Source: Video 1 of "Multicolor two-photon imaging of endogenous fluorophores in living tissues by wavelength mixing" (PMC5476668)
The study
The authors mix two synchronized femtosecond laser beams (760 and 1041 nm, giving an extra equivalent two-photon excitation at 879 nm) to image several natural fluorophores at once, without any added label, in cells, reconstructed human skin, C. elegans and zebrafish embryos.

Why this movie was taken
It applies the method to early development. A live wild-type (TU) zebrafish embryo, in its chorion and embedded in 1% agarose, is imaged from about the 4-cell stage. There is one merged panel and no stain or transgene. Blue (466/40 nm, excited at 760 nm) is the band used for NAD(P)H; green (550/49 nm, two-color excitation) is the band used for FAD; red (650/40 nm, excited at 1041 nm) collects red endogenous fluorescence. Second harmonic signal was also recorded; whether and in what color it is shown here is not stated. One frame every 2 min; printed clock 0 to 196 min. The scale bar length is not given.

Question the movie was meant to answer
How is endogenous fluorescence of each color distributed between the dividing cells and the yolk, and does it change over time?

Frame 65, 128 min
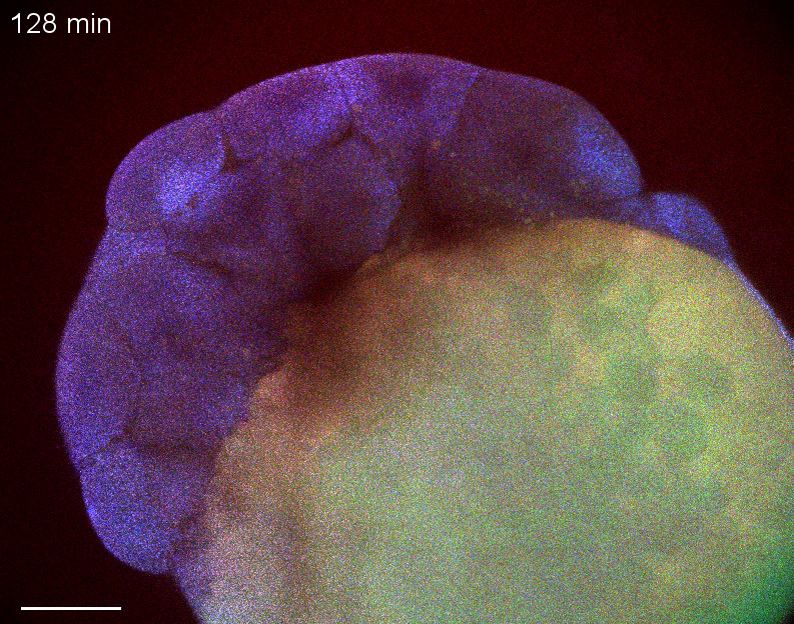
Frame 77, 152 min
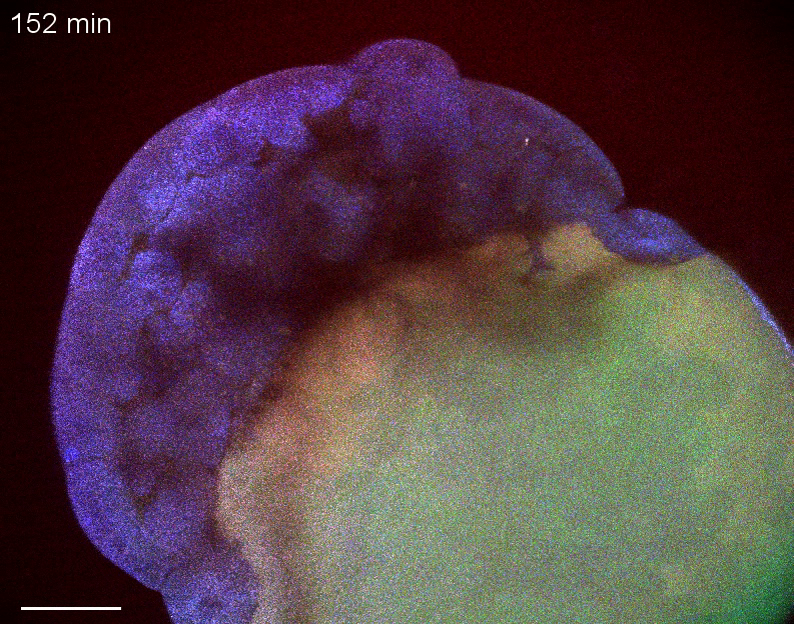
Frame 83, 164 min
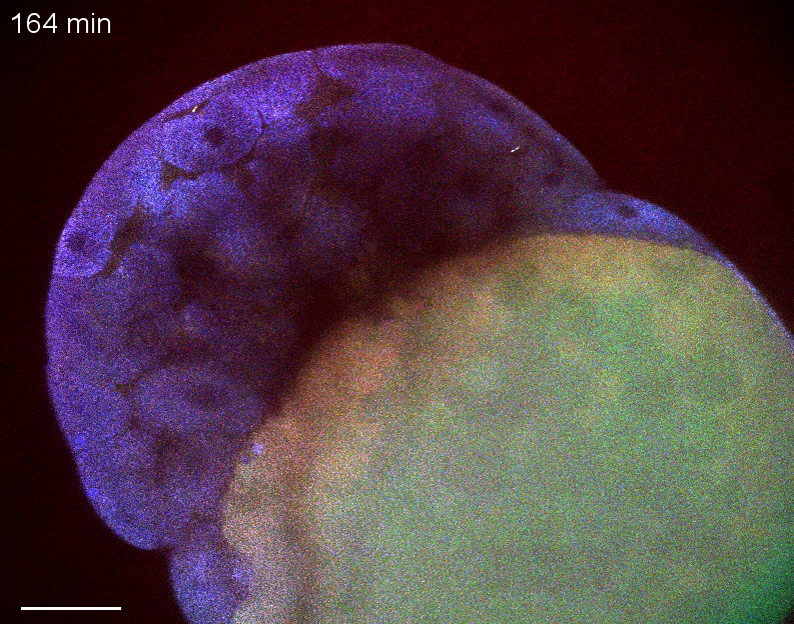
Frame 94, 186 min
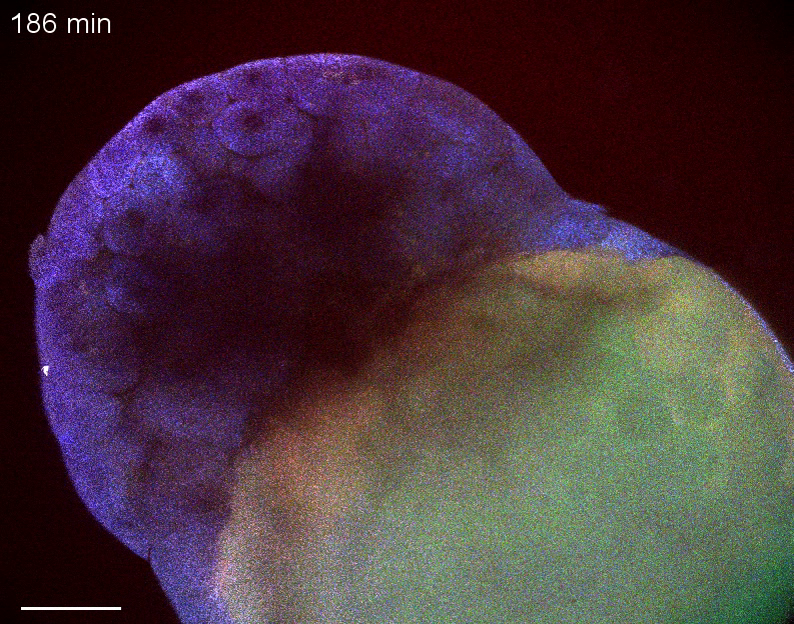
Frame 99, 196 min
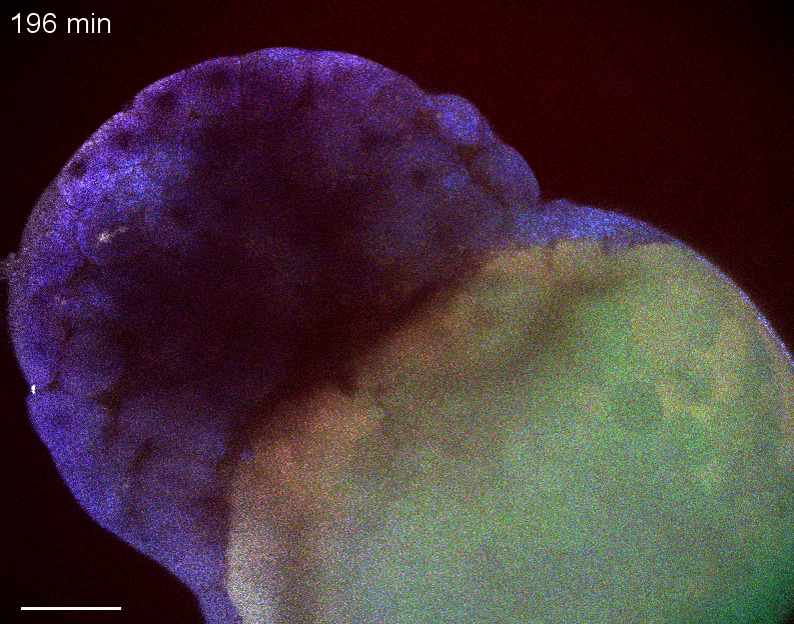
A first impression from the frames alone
One cell goes from dark nucleus to spindle-like pair to new dark cores without a label. Seen: a dark NAD(P)H-band-poor core is present until about 166 min, a bright two-part body takes its place at 168-172 min, partitions appear by 178 min, and small dark cores return at 182-186 min. At 196 min a similar body replaces a core in an inner flank cell within one 2 min frame. Inference: nuclear envelope breakdown, spindle, division and nuclear re-formation are read from native contrast alone, leaving about 15 min without a nucleus. If real, that is a long mitotic window for a cleavage-stage cell.

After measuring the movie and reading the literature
Dividing cell's glowing spindle; one later nucleus is a neighbour's
In an unlabelled zebrafish embryo one cell loses its dark nucleus and shows its dividing spindle for about 8 minutes, but at least one of the two nuclei seen afterwards belongs to a neighbouring cell, so the claimed 15 minutes without a nucleus is not established.

The test this finding most needs, a z-stack with a nuclear marker, does not exist for this movie. Where the daughters' nuclei are is therefore untested. What can be tested is whether the cores that return lie in the cell that divided.

The first half of the observation holds. A rounded cell near the animal pole has a core poor in the NAD(P)H band, ratio 0.42-0.47 at 162-166 min. At 168 min a two-part white body takes its place, raised in all three bands, and fades by 178 min, about 8 min in all. In a second cell a core at 0.39-0.49 reads 0.79 when a white body appears at 196 min. Five such pairs were noted by eye; in the other three no clear core preceded the pair, so the link between core loss and spindle onset rests on 2 of 5.

The white body's identity is given by the authors: harmonic signal is drawn in white, they assign it to mitotic spindles, and Figure 4d shows a like pair. The nearest independent paper opened, PMC5533768, saw spindle signal from 20 to 480 s at about 20 C, with a dim middle. Shape and duration agree, so this looks like an ordinary spindle.

The second half is not confirmed. The right-hand returning core tracks to a neighbouring cell in 72 of 72 variants, and forward tracking agrees. The left-hand core went against my first reading: 52 of 72 tracks end just inside a hand-drawn mother outline and 20 outside, all near its rim. It may be a daughter nucleus or a surface cell's. The variants share one method and are not independent. The interior mother regions stay at 0.80 or above to 190 min and 0.81 or above to 186 min, while the returning cores reach 0.44 and 0.38. Motion also increases at 182-186 min, just as the cores appear, so even a daughter's core could have moved into section. The 15-16 min is then at most an upper limit for one daughter.

Video 2 shows dark cores coming and going by eye, but an automatic count did not resolve waves. Video 3 is a 48 h embryo.

What remains is a spindle already reported by the source, and a nucleus-free window that this single section cannot establish or exclude. A marked z-stack at 1 min or faster and known temperature would decide it.

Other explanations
1) Reader's version in full (both cores in the daughters, about 15 min without nucleus). For: left core may come from the mother's rim (52 of 72 tracks). Against: right core 0 of 72; interior daughter regions show no core. 0.04. 
2) Left core alone is a daughter nucleus that entered the section at 182 min. For: the same 52 of 72, and rapid motion at that time. Against: 20 of 72 outside; it lies above the bright lobe that follows the mother's interior. Even so 16 min would be only an upper limit, since entry into section and re-formation look alike. 0.4.
3) Mitosis truly prolonged by photodamage or cold. For: no daughter core seen by 186-190 min; no temperature found in passages read. Against: spindle signal about 8 min, close to the 20-480 s at about 20 C in PMC5533768. Not excluded. 0.05.
4) White body is a fluorescent granule or debris. Against: two-part, raised in all bands, at the nuclear site, SHG shown in white. 0.03.
5) Dark core is a vacuole or gap. Against: inside a rounded cell, replaced by the spindle in 2 cells. 0.02.

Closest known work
Nearest: PMC5533768 (passages opened): SHG time-lapse of spindles in zebrafish within 4 h of fertilisation at about 20 C, signal 20-480 s from prometaphase to telophase, dim middle. Same: two-part body, about 8 min. Differs: faster sampling, interferometry, no NAD(P)H core. PMC5476668 (source, passages opened): same movie and spindle SHG, no nuclear timing found. PMC10214854 (passages opened): nuclear cycle and envelope breakdown in early zebrafish with injected probes, 1.5 min z-stacks; no label-free contrast. Olivier 2010 (Science) is cited by PMC5533768; not opened. Left as new: only the pairing of core loss with spindle onset in one 2 min frame in 2 cells, expected from known mitosis.

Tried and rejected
Dropped after testing: my reading that both returning cores belong to neighbours; the left core is undecided. White-body detector: a check gave no output; a check was swamped by yolk and embryo edge and its output was cut off, so the five pairs are by eye and not a census. Automatic core count in Video 2 showed no clean waves, so the waves seen by eye are unmeasured. Half-separation in the 196 min cell was unusable. Searches for mitotic timing gave no direct comparator.

